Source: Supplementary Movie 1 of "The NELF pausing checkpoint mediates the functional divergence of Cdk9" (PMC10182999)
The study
The authors deplete the pausing factor NELF and/or inhibit the kinase Cdk9 with Flavopiridol in Drosophila cells and tissue, and test what happens to RNA polymerase II (Pol II) in early transcription.

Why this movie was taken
It is the Luciferase RNAi control, with no Flavopiridol, in the live-imaging set. A polytene nucleus in a salivary gland dissected from a third-instar larva carries an Hsp70 transgene next to 256 LacO sites. LacI-mCherry binds these sites and marks the locus (apparently magenta; colours are not stated). The Pol II subunit Rpb9 is fused to photoactivatable GFP (apparently green), which is dark until activated. A 2-photon laser activates it only at the locus, over 2-3 s, between the first frame and time 0. Z-stacks, analysed as maximum projections, were taken every 15 s; the printed clock runs from -15 to 450 s. Single panel, no heat shock. Scale bar 5 µm.

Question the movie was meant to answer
How does the Rpb9-paGFP signal at the marked locus behave over time after local photoactivation in control glands?

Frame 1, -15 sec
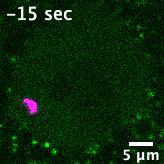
This salivary gland nucleus is polytene: its chromosomes have replicated many times without separating, so hundreds or more copies of the Hsp70 transgene lie aligned in one band. LacI-mCherry, bound to the adjacent LacO repeats, shows that band as a compact, bent body 3-4 µm across, probably near the nuclear edge.

From other work, uninduced Hsp70 is not empty. Pol II initiates, transcribes roughly 20-60 nucleotides, then pauses, held by NELF and DSIF. Cdk9, the P-TEFb kinase, normally releases it into elongation, and heat shock greatly increases that release; a paused polymerase can also terminate and leave. In this control, NELF should be intact and Cdk9 uninhibited.

Activating Rpb9-paGFP only at the locus will tag the polymerases there at that moment. Unbound ones should diffuse away quickly, so the remaining signal should report how long engaged Pol II stays, whether it leaves by termination or by elongating off the gene, with bleaching as a further source of loss.

For now Pol II is present but unseen: the locus shows no distinct Rpb9-paGFP signal and the nucleoplasm only a faint, even haze. The scattered bright granules around the nucleus are probably cytoplasmic autofluorescence, since nothing has yet been activated.

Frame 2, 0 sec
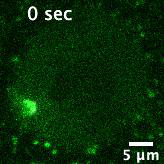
The photoactivating pulse has tagged the Pol II at the Hsp70 locus. Rpb9-paGFP, dark there 15 s earlier, now shines over the bent body that LacI-mCherry marked and fills its concave side. No gene has been switched on: polymerases already present have become visible, while those arriving later from elsewhere in the nucleus should mostly stay dark.

This starting population is probably mixed. The bright core should include Pol II engaged on the transgene, much of it probably paused. The fainter halo, reaching about 4 µm into nearby nucleoplasm, probably contains unbound Pol II diffusing away, plus some on neighbouring chromatin caught by the pulse. The haze across the rest of the nucleus also rises by about a tenth while the cytoplasm does not, so some tagged Pol II has probably already spread, or some was activated outside the target. The illuminated area also shapes the core, so brightness alone cannot separate bound from free; persistence will.

LacI-mCherry falls to about a quarter of its earlier level but keeps the same bent outline, so it was probably bleached by the pulse rather than released from LacO. The surrounding granules barely changed, which fits autofluorescence.

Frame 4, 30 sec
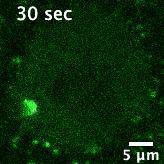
The tagged Pol II is sorting into two pools: a mobile one that drains away over tens of seconds and a held one that stays. The Rpb9-paGFP halo around the locus loses almost half its excess by 15 s and about two-thirds by 30 s, while the core stays bright and its border sharpens. This supports the earlier guess that much of the halo was unbound Pol II. Freely diffusing polymerase should leave this few-micrometre zone within seconds, so the part still there at 30 s is probably slowed by brief chromatin binding. The haze across the nucleus stays slightly above its level before the pulse and does not rise further, so what leaves now is diluted in a large volume.

The core outlasts the halo and is therefore probably mostly chromatin-engaged, much of it paused. In other work, paused Pol II on Hsp70 is remarkably stable (PMC5002978). Repeated local rebinding could also retain it, and saturated display in the brightest part could hide a modest loss. Signal also persists on the concave side, beside the band that still carries LacI-mCherry. It may therefore mark the transgene next to the LacO repeats or other engaged chromatin caught by the pulse.

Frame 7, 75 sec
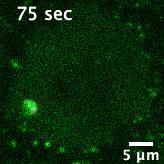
The Hsp70 locus is now losing its tagged Pol II slowly, while the last of the mobile pool clears. The remaining halo disappears into the surrounding haze by about 60 s. Between 30 and 75 s the Rpb9-paGFP core dims by only about 15% and its solid bright area turns mottled, yet it keeps its place and roughly its outline. Most of the held pool therefore seems to outlast diffusion by far, as expected if much of it is paused with NELF in place.

The decline probably reflects individual polymerases leaving one by one across the many aligned gene copies, by terminating or by escaping into elongation. At the 1-2 kb per minute measured elsewhere, an elongating polymerase would clear a gene of a few kilobases within minutes, so the two exits look alike here. Dark Pol II may be refilling the vacated promoters, so fading need not mean an emptier gene. LacI-mCherry on the same band holds steady, so a focus shift is unlikely to cause the loss. Bleaching of paGFP by repeated imaging could still contribute; the surrounding granules, as probable autofluorescence, cannot serve as its control.

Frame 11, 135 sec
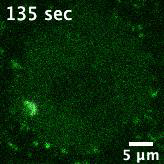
The Hsp70 locus keeps a long-lived Pol II pool while a less firmly held one drains from beside it. Between 75 and 135 s the Rpb9-paGFP signal thins gradually and most on the concave side, leaving a curved band that resembles the body LacI-mCherry first marked. The more persistent polymerases therefore seem to lie along or right next to the LacO-marked band, where the transgene should be. This weakens the earlier possibility that the concave side holds the main Hsp70 pool.

Polymerases lost from that side may have been elongating on nearby chromatin or briefly rebinding there, whereas paused Pol II on Hsp70 would last longer. Uniform bleaching could give a similar outline if that side was dimmer to begin with, and slight rotation of the locus could too. The band's paler tint probably includes residual LacI-mCherry, so its brightness is not all Pol II. Still, substantial tagged Pol II remains over two minutes after activation, consistent with stable pausing but not proof of it.

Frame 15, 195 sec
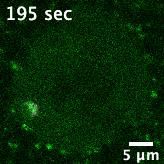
The Hsp70 locus is still giving up its tagged Pol II slowly, yet more than half of the starting signal remains on the marked band more than three minutes after activation. Rpb9-paGFP there falls by about a fifth between 135 and 195 s, with no abrupt drop, as expected if polymerases leave independently, by termination or elongation, from many gene copies. Bleaching could add to the loss. A focus shift is unlikely to, because LacI-mCherry on the same band stays level.

The locus also turns paler, because Rpb9-paGFP falls while LacI-mCherry neither falls nor recovers. The combined brightness therefore increasingly overstates Pol II. Rpb9-paGFP is strongest over the LacI-mCherry band itself, to within about 0.2 µm, with a weaker shoulder on its concave side. That fits a transgene next to the LacO repeats, too close to separate here. The concave shoulder keeps thinning, which supports a less firmly held pool beside the band.

A small streak brightening near the nuclear edge is more likely an autofluorescent granule moving into view than released Pol II, which should disperse rather than concentrate; it also shows faintly in the LacI-mCherry signal.

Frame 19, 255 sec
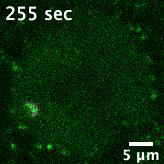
The Hsp70 locus still holds about half of its tagged Pol II more than four minutes after activation, and the slow loss continues. Rpb9-paGFP on the LacI-mCherry band falls by roughly a tenth between 195 and 255 s, from about 57% to 51% of its level just after the pulse. Single steps between time points are hard to see, but the trend over the minute is not. The signal now forms a short, mottled band over the LacI-mCherry body. The shoulder on the concave side is fading at about the same rate, so what remains there is no longer clearly less stable than the rest.

The lapse of time helps identify what remains. At elongation rates of about 1 kb per minute or more (PMC5002978), polymerases already transcribing a gene of a few kilobases at activation should mostly have run off by now. The survivors are therefore probably enriched for Pol II that has stayed paused, with some perhaps released only recently; local rebinding remains possible. Their persistence also limits how much bleaching can have occurred, since bleaching and departure together have not erased the signal.

The streak near the nuclear edge dims without vanishing, which fits a granule shifting through focus.

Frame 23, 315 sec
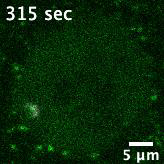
The Hsp70 locus has lost more of its tagged Pol II, and about 40% of the starting signal remains on the marked band five minutes after activation. Rpb9-paGFP there falls from about 51% to 42% of its first level between 255 and 315 s, and the distinct band breaks into a paler, more mottled body at 285 s, with brighter Rpb9-paGFP again standing out at 315 s. The decline follows the earlier slow pace, with neither a plateau nor a sudden release, so even persistent polymerases appear to turn over.

A gradual tail is expected if paused polymerases terminate or escape at random across many gene copies, and fits the stable pausing reported for Hsp70 (PMC5002978). Bleaching could deepen it. The locus pales because Rpb9-paGFP falls over a constant LacI-mCherry background, so combined brightness is a poor guide to Pol II, although Rpb9-paGFP itself is still well above the nucleoplasm. The nucleoplasmic haze is unchanged, as expected if departing polymerases disperse rather than gather elsewhere.

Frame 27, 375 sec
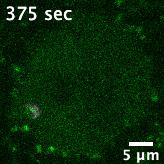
The Hsp70 locus keeps losing tagged Pol II at the same fractional pace: about a third of the starting signal lingers on the marked band more than six minutes after activation. Rpb9-paGFP there falls from about 42% to 33% of its first level over this minute, roughly a fifth of what was left. The locus stays in place relative to its surroundings, its convex rim shifts further toward LacI-mCherry, and flecks of Rpb9-paGFP remain within the band and along its inner side at 360 and 375 s.

A loss that removes a similar fraction each minute is expected when each remaining polymerase has a roughly constant chance of leaving: as fewer remain, fewer depart. Nothing so far requires a separate, especially stable class of paused complexes, though a small one, or local rebinding, could be hidden. The band's Rpb9-paGFP still stands clearly above the nucleoplasmic haze, and the steady LacI-mCherry beside it argues that the dimming is not the locus leaving focus. Untagged Pol II may meanwhile keep the promoters occupied.

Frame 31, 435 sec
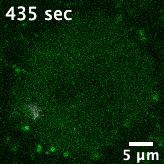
The Hsp70 locus is still partway through its tagged Pol II's turnover more than seven minutes after activation: nearly 30% of the starting Rpb9-paGFP remains on the marked band. The loss over this minute is small, from about 33% to 29%. The brighter flecks soften from 390 s and are hard to pick out at 420 and 435 s, leaving a narrower pale band in the same place. The change is close to the noise, so it need not mark a distinct release.

The band has a mixed tint rather than the LacI-mCherry appearance it had before activation, so tagged Pol II still overlaps it.

Over the whole movie, the control locus lost its mobile halo within about a minute and most of its held pool over several minutes, with an apparent half-life of about 3.5-4 min. This fits paused Pol II that is stable but turns over, through termination or Cdk9-driven release. LacI-mCherry stays level throughout, so loss of focus is not the explanation. Bleaching, elongation and rebinding remain unseparated, so apportioning the loss requires the NELF-depleted and Flavopiridol-treated glands.

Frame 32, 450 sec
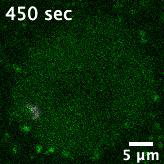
The Hsp70 locus shows no clear further loss of tagged Pol II over these last 15 s, and about a quarter of the starting Rpb9-paGFP remains on the marked band seven and a half minutes after activation. The pale band keeps its place and roughly its brightness, and a few Rpb9-paGFP flecks stand out again along its inner side, toward one end. New tagging is not expected without another pulse, and the band as a whole does not brighten, so their return more likely reflects noise than Pol II arriving, though rebinding of a few tagged molecules cannot be excluded.

The survivors could include unusually stable paused polymerases, but a steady chance of leaving, as over the preceding minutes, would by itself leave about this many. The band's mixed tint still fits Rpb9-paGFP overlapping a constant LacI-mCherry signal. Correction for bleaching and for the display scale would be needed to turn this fraction into a number of polymerases.

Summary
In this unheated control nucleus, Pol II already occupies the Hsp70 locus, and tagged molecules leave in at least two phases. At -15 s, LacI-mCherry marks the compact polytene locus while Rpb9-paGFP is dark. The pulse makes resident polymerases visible by 0 s as a bright core with a diffuse halo. The halo loses about two-thirds of its excess by 30 s and is gone by about 60 s, as expected for unbound Pol II, probably slowed by brief binding. Rpb9-paGFP on the LacI-marked band fades steadily: to about 80% at 75 s, 57% at 195 s, 42% at 315 s and a little over a quarter at 450 s.

Other work shows that uninduced Hsp70 holds paused Pol II through NELF and DSIF until it terminates or Cdk9 releases it, and that this paused Pol II is remarkably stable (PMC5002978). The slow fading fits such stable but exchangeable pausing across many aligned gene copies. Untagged Pol II may replace what leaves, so fading need not mean an empty promoter. The movie does not directly show pausing, termination or elongation.

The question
In this control gland, the Rpb9-paGFP signal at the locus persists for minutes and declines gradually after the rapid loss of the halo. The movie answers the question clearly in qualitative terms and gives a rough rate. From about 60 s onward a single decay with an apparent half-life of 3.5-4 min describes the band, with no plateau and no sudden release. LacI-mCherry on the same band stays level after the pulse, so loss of focus does not explain the fading, and the nuclear haze does not fall, which argues against strong paGFP bleaching, although slow activation by imaging could mask it. The half-life remains approximate because bleaching is uncorrected, the earliest display is partly saturated and the display scale is unknown. One nucleus also cannot show variation. In the companion movies of single treated nuclei, the locus loses a larger share of its signal in the first half minute, most of all with NELF-D RNAi plus Flavopiridol. That direction fits a role for NELF and Cdk9 in the early loss, but pulse brightness differs between the nuclei and replicates are needed.

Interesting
First, persistent Rpb9-paGFP is strongest over the LacI-mCherry band itself, with a weaker shoulder on the concave side that fades faster during the first few minutes and then at the same rate. The transgene may lie within or right beside the LacO repeats, with briefly engaged Pol II on nearby chromatin, or the pulse may have favoured that side. Confidence is low to moderate; DNA FISH for both sequences, or channel-aligned z-stacks, would test it.

Second, departing Pol II forms no visible reservoir around the locus: the halo disperses and does not return. The haze across the nucleus rises by about a tenth with the pulse and stays up, so tagged Pol II probably spreads through the whole nucleus. In other work, heat-shocked Hsp70 loci locally recycle Pol II, so the uninduced gene may lack such retention. I am moderately confident that there is no large reservoir, but not that rebinding is absent. Repeating the activation after heat shock, with single-molecule tracking, would test this.

Third, LacI-mCherry drops to about a quarter with the pulse and then stays flat to 450 s, while in the NELF-D RNAi companion movie it climbs back partway over the same time. Stable LacI binding after bleaching, or a small free pool, could explain the flat level here, as could recovery balanced by imaging bleaching. Confidence is low; mCherry-only FRAP would separate them.

